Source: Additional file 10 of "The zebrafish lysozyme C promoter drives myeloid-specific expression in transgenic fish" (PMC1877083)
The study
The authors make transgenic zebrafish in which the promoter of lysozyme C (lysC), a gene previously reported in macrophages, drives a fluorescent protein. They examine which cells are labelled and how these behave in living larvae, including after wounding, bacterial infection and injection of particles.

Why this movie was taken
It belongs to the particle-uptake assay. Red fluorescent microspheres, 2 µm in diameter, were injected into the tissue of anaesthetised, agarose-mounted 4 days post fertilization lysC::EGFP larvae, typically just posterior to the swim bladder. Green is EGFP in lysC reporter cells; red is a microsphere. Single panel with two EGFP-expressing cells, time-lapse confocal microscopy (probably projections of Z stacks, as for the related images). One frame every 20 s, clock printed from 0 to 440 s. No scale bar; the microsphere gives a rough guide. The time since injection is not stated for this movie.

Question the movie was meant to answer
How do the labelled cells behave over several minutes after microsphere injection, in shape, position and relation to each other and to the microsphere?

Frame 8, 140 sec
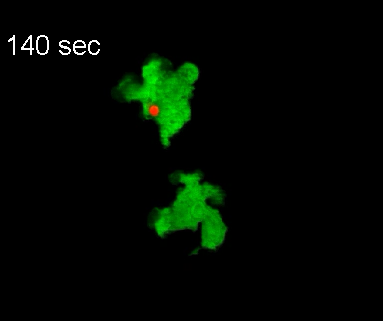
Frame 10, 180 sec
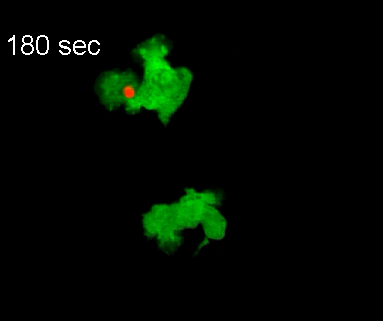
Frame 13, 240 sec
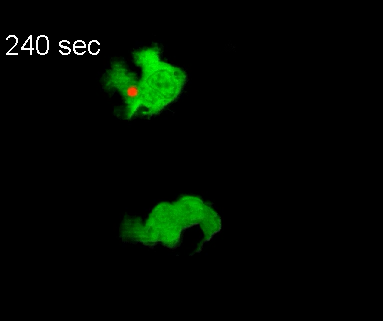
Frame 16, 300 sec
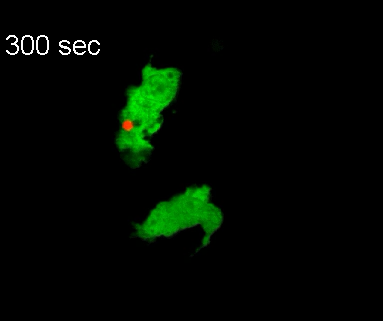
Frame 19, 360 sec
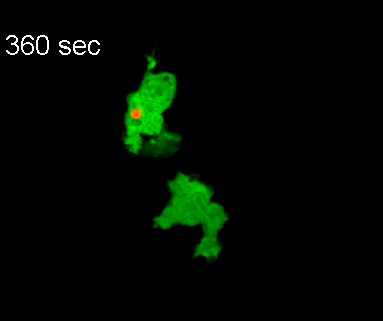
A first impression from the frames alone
A thinned tail thread is refilled and becomes the cell's larger front. Seen: the far end thins to a thread by 140-180 s. Its tip stays nearly fixed to about 320 s. It then gains a knob (340 s), becomes a lobe (360 s), widens at the neck (380-400 s) and fans out as a dim lamella that fills by 420-440 s. Known: retraction fibres are normally remnants that snap or are withdrawn as a cell leaves. Inference: retained adhesions on the thread may act as a guide or a reserve front, letting the cell reverse along its own path without building a new route. A pre-existing tissue track is an alternative.

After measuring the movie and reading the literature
White cell refills its leftover tail thread
In a living zebrafish larva, one white blood cell drew back one end to a thin thread for about three minutes and then refilled it into its largest extension, but one such case (plus a partial one) cannot show that the thread guided the cell.

When a white blood cell draws in one end it can leave a thin thread behind. In this movie one of two cells refills such a thread and turns it into its largest extension; the other does so only in part.

The bead-free cell begins with a broad lobe at the end away from its neighbour. By 260-280 s this has thinned to a thread 4-6 pixels wide, against a bead of about 10 pixels. The thread is detected in ten consecutive frames, its tip staying within about 12 x 9 pixels. At 300-320 s the stalk thickens, at 340 s a knob wider than the neck appears toward the far end, and by 440 s the region holds 1,822 pixels, from a minimum of 60. The cell centre moves 30 pixels toward it. Drift, bleaching and repeated frames do not explain this. The observation stands.

In the bead-bearing cell an upper lobe also drains to a thread that thickens and opens into a small fan in the last frame, but this is not its main front.

The proposed meaning fares less well. I first took exact retracing of old ground as support for guidance: 100% of newly covered pixels from 340 to 380 s. A control removes that support. Fronts without any thread in the same period also cover 75-100% old ground, although the control pools both cells' history. These cells work over the same small area repeatedly. Nor are thread sites clearly preferred: threads form 10-18% of the outline, and two hits among about seven fronts have a chance probability of 0.15-0.34. In Additional file 3 two persistent threads were both withdrawn, so over testable movies one of four was reused fully and one partly. The wound movies are too coarse.

Seen, then, is a thread refilled. Attachment of its tip is inferred from stillness; cause is untested. A hidden tissue track could produce the same pattern.

The paper says only that the cells are active and touch; Figure 7 shows stills. The nearest known result is that daughter cells respread along retraction fibres after division; anchored macrophage filopodia triggering a lamella is also close. What remains new is a single in vivo example in an untreated, non-dividing cell. It would be worth following many threads prospectively and cutting some by laser, with tissue labelled and depth recorded.

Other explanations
Thread acts as a guide or reserve front (about 20%). For: the knob swells at the far end rather than the base; a partial second case; anchored macrophage filopodia do trigger lamellae in culture (PMC3791455). Against: P 0.15-0.34; 2 of 4 threads withdrawn; old ground re-covered without threads too.
Pre-existing tissue track (about 15%). For: repeated use of the same ground by several fronts. Against: the overshoot and widening at 420-440 s. Unlabelled tissue cannot be seen, so it is not excluded.
Projection overlap of lobe and thread at different depths (about 5%). For: no Z-stacks, dim margins. Against: the same stalk thickens at 300-320 s before the knob, and thread coverage is 84-95%.

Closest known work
Nearest: PMC7614879 (opened, passages): daughter cells respread along retraction fibres to reoccupy the mother's footprint. Same: a thread is kept and refilled. Differs: after mitosis, adherent cultured cells.
PMC3791455 (opened, passages): stable macrophage filopodium contacts induce a local lamellipodium and steer the cell; without contact filopodia retract within 2 min. Differs: filopodium on a bacterium, in vitro.
PMC8257581 (opened, passages): cultured cells return over visited ground and overshoot its edge. Differs: patterned substrate, deposited footprint, no thread needed.
PMC9225946 (opened, passages): zebrafish neutrophil extensions form preferentially at the leading edge; blebbistatin lets new fronts form at rear or side.
PMC8595366 (opened, passages): optogenetic reversal of HL60 cells, easier when weakly polarised.
PMC3401556 (opened, keyword search, no match).
Left as new: one in vivo example in an untreated, non-dividing lysC-labelled cell.

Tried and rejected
Drift, duplicates, bleaching: rejected as causes. Retracing as evidence for guidance: dropped, because thread-free fronts also retrace (300 s top front 100%, 320 s 75%, 340 s 100%; upper cell lower-right fronts at 340-400 s 91-100%). In this test the history pools both cells and grows with time, so late fronts score high by construction. Site preference: not significant; front count by eye, and the outline share is an imperfect null. Threads always reused: rejected, 2 of 4 withdrawn; that comparison is one round cell at 30 s per frame in another tissue and stage. Dependence on lacking a bead: not supported, since the bead-bearing cell does it in part. Effect of the 40-80 s contact: untestable with one pair. A last literature search was refused, quota used.

